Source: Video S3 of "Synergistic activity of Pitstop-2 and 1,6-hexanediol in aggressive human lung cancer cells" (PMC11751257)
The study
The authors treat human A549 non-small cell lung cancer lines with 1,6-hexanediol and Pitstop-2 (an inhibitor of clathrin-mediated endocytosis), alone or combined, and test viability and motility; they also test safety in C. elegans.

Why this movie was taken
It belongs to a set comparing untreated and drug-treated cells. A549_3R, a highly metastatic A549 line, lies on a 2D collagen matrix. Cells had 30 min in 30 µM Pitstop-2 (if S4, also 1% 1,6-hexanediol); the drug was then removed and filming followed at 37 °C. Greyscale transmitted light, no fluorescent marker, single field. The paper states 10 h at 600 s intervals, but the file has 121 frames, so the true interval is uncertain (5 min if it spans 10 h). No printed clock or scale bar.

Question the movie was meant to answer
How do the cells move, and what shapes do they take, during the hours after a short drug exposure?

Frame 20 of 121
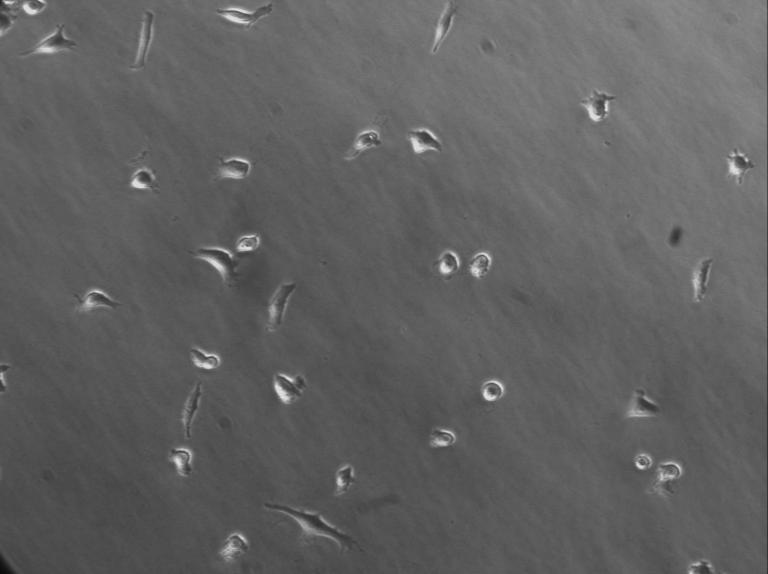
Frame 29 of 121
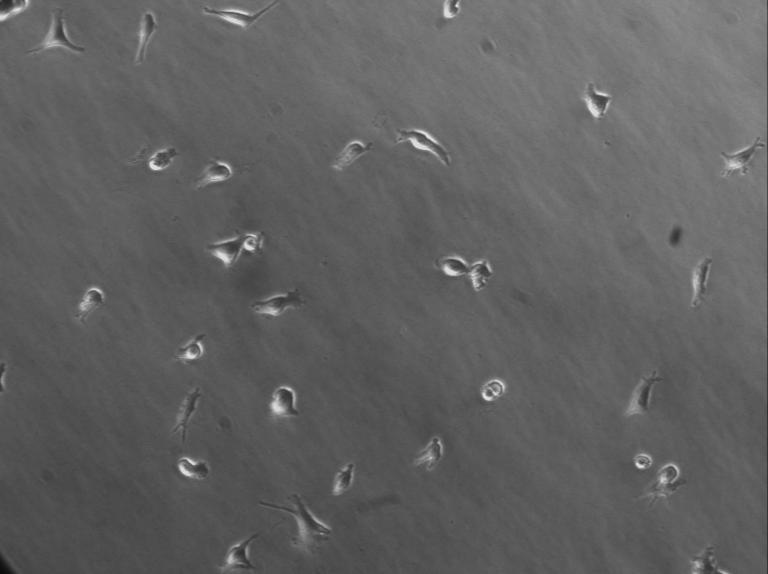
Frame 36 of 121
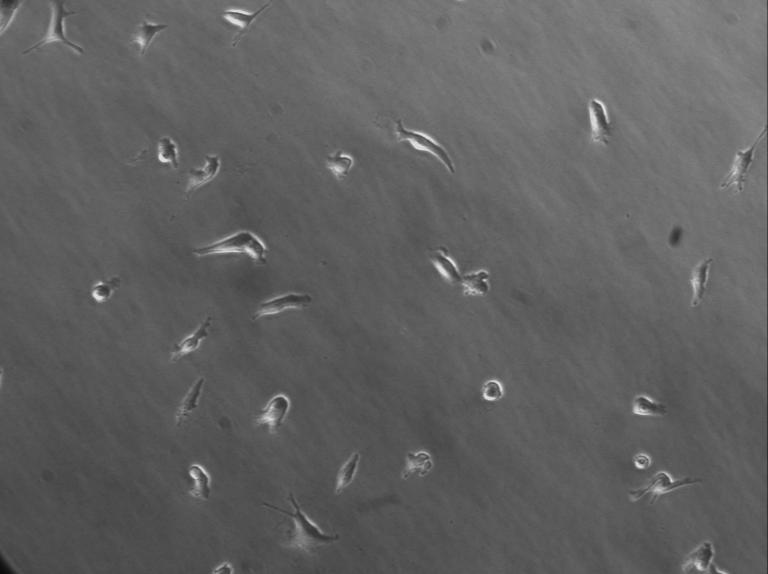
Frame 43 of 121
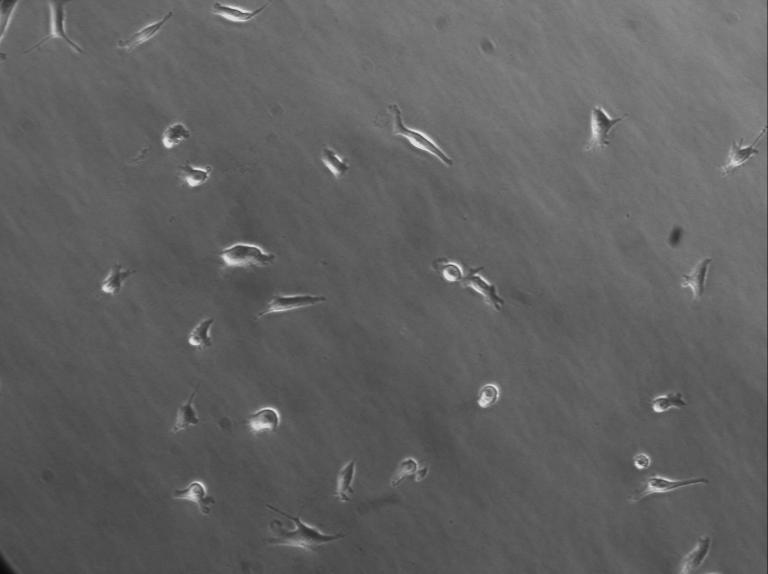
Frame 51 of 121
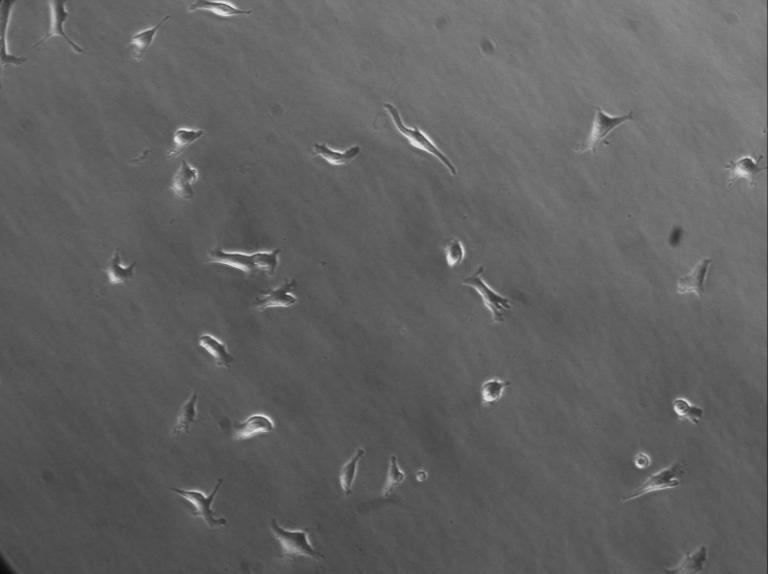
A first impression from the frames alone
The only clear division attempt regresses and the cell respreads as one body. Seen: the cell rounds, shows a sharp two-lobed cleft by frames 24-28, loses the cleft by about frame 35 and later spreads as a single outline. Established: Pitstop-2 and loss of endocytic adaptors have been linked to mitotic defects in other cells. Inference: this is furrow regression that probably leaves a binucleate or tetraploid cell, possibly as a late effect of a brief exposure. It is one event and could be chance.

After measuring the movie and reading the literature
Apparent failed division ends as two bodies again
In one lung cancer cell that seemed to start dividing and then merge back into one body, two bodies show again about 90 frames later, so it more likely divided into two daughters that lay against or over each other than failed to divide, though no label proves this.

This is one event in one cell, without a nuclear or membrane label. The first reader saw it round up, cleave, lose its cleft and spread as one body, and inferred a failed division. The early part is real. The cell rounds at frames 15-16, shows a plate-like bar at 23 and a two-lobed cleft at 24-28, then compacts until only one outline is visible at 34-38. Area returns from 533 px at frame 24 to 478 px at 36, almost the 477 px of the round mother. Drift is at most 0.25 px.

The story does not end there. A separate round body reappears beside a spread one at 60-65, 82-87 and 107-109. Between 113 and 114 the outline becomes two rimmed bodies with a bright band between them, near the original division axis. Nothing else enters the crop from frame 16 to 121. A combined two-body test is met by this cell in 4 of 121 frames and by 25 of 2,627 other object-frames; outside it, the only run of 3 or more frames is a pair seen as two cells. That test misses known clefts, so its silence in between means nothing.

Can these optics hide two cells in one outline? That same pair, clearly two at 7-34, has almost no neck (0.92-0.97) at 36-44 and is two again by 56-63. In the 1,6-hexanediol movie two single-outline bodies come apart without rounding. Against my reading: our cell hides its boundary for about 75-80 frames, far longer than that pair; 3 of 3 followable untreated doublets never lose theirs; two cells in the combination movie look like one from about frame 21 and do not visibly separate again; and the target's bodies touch again at 120-121.

I favour a completed division with daughters pressed together or stacked (about 78%). A regressed, binucleate cell that later stretched is possible (about 17%). A drug effect is untested: one uncertain case against 0 of 3 untreated. Published Pitstop 2 work in HeLa reports metaphase arrest and cites recovery of endocytosis within 30 min of washout, whereas this cell passed metaphase after washout.

All three source figures and the supplement text concern viability, motility and worm safety, with no scoring of division. Regression and re-fusion of daughters are already described with other causes. The case is ordinary and scores low; H2B and membrane labels would settle it.

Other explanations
1. True furrow regression to one binucleate cell that later stretches into two lobes or re-cleaves (about 17%). For: complete loss of the cleft at 34-38, size back to that of the round cell, long single outline, contact again at 120-121. Against: abrupt change at 113-114 to two separately rimmed bodies, and the intermittent round body before it. Two cores could be two nuclei, so not excluded.
2. Delayed abscission with a thin bridge throughout: a variant of the best explanation, not separable here.
3. Blebbing or pseudo-cleft without mitosis (about 3%). Against: stable rounding, plate-like bar, symmetric doublet.
4. A second cell arriving (about 2%). Against: none enters the crop in any frame 16-121.
Separate question, cause: that Pitstop-2 caused a failure (about 4%). Untested: 1 event, against 0 of 3 in untreated cells, cannot show a difference. PMC3567983 reports metaphase arrest rather than cytokinesis failure and cites recovery of endocytosis within 30 min of washout; this cell entered mitosis about 15 frames into filming, after washout.

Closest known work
Nearest opened: PMC4891019 (passages): after chrysotile about 20% of mitotic RPE-1 and LC-HK2 cells regress after 4-16 h in cytokinesis, and some daughters approach again and fuse. Same: daughters coming back together. Differs: different cause; no later re-separation in the passages read.
PMC5438690 (passages): divisions in spheroids return to one round cell with two nuclei, shown with H2A-GFP; normal separation on glass. Closest to rival 1; differs in nuclear label and 3D setting.
PMC3567983 (passages): Pitstop 2 in HeLa traps cells in metaphase; cites clathrin-minus furrow instability. Same drug; differs in stage and cell line.
PMC5823655 (abstract opening only): non-adherent fibroblasts delay abscission. Not opened.
PMC3142233 (abstract opening only): dynamin inhibitors block cytokinesis; different target. Not opened.
What is left as new: nothing established; at most one unlabelled example of a long-hidden daughter boundary.

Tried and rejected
Debris-based drift measures picked the wrong patch and failed; replaced by whole-frame texture registration with a positive control. Band-between-cores alone was non-specific (fires on the round target at 17-22 and on 6.4% of other object-frames); tightened by adding neck width, which is specific but misses the target's cleft at 24-28 and 3 of 3 S1 doublets, so negatives are not used. Neck width alone is 0.92 at the known cleft in frame 24, so a neck near 1 cannot prove the furrow was absent; the 0.20-0.24 necks at 120-121 come from fragmented thresholding and are not used. Area cannot tell one cell from two stacked cells. No duplicate frames. A bilobed neighbour was checked: a single cell can look peanut-shaped through a protrusion, without two rimmed bodies in the frames viewed.

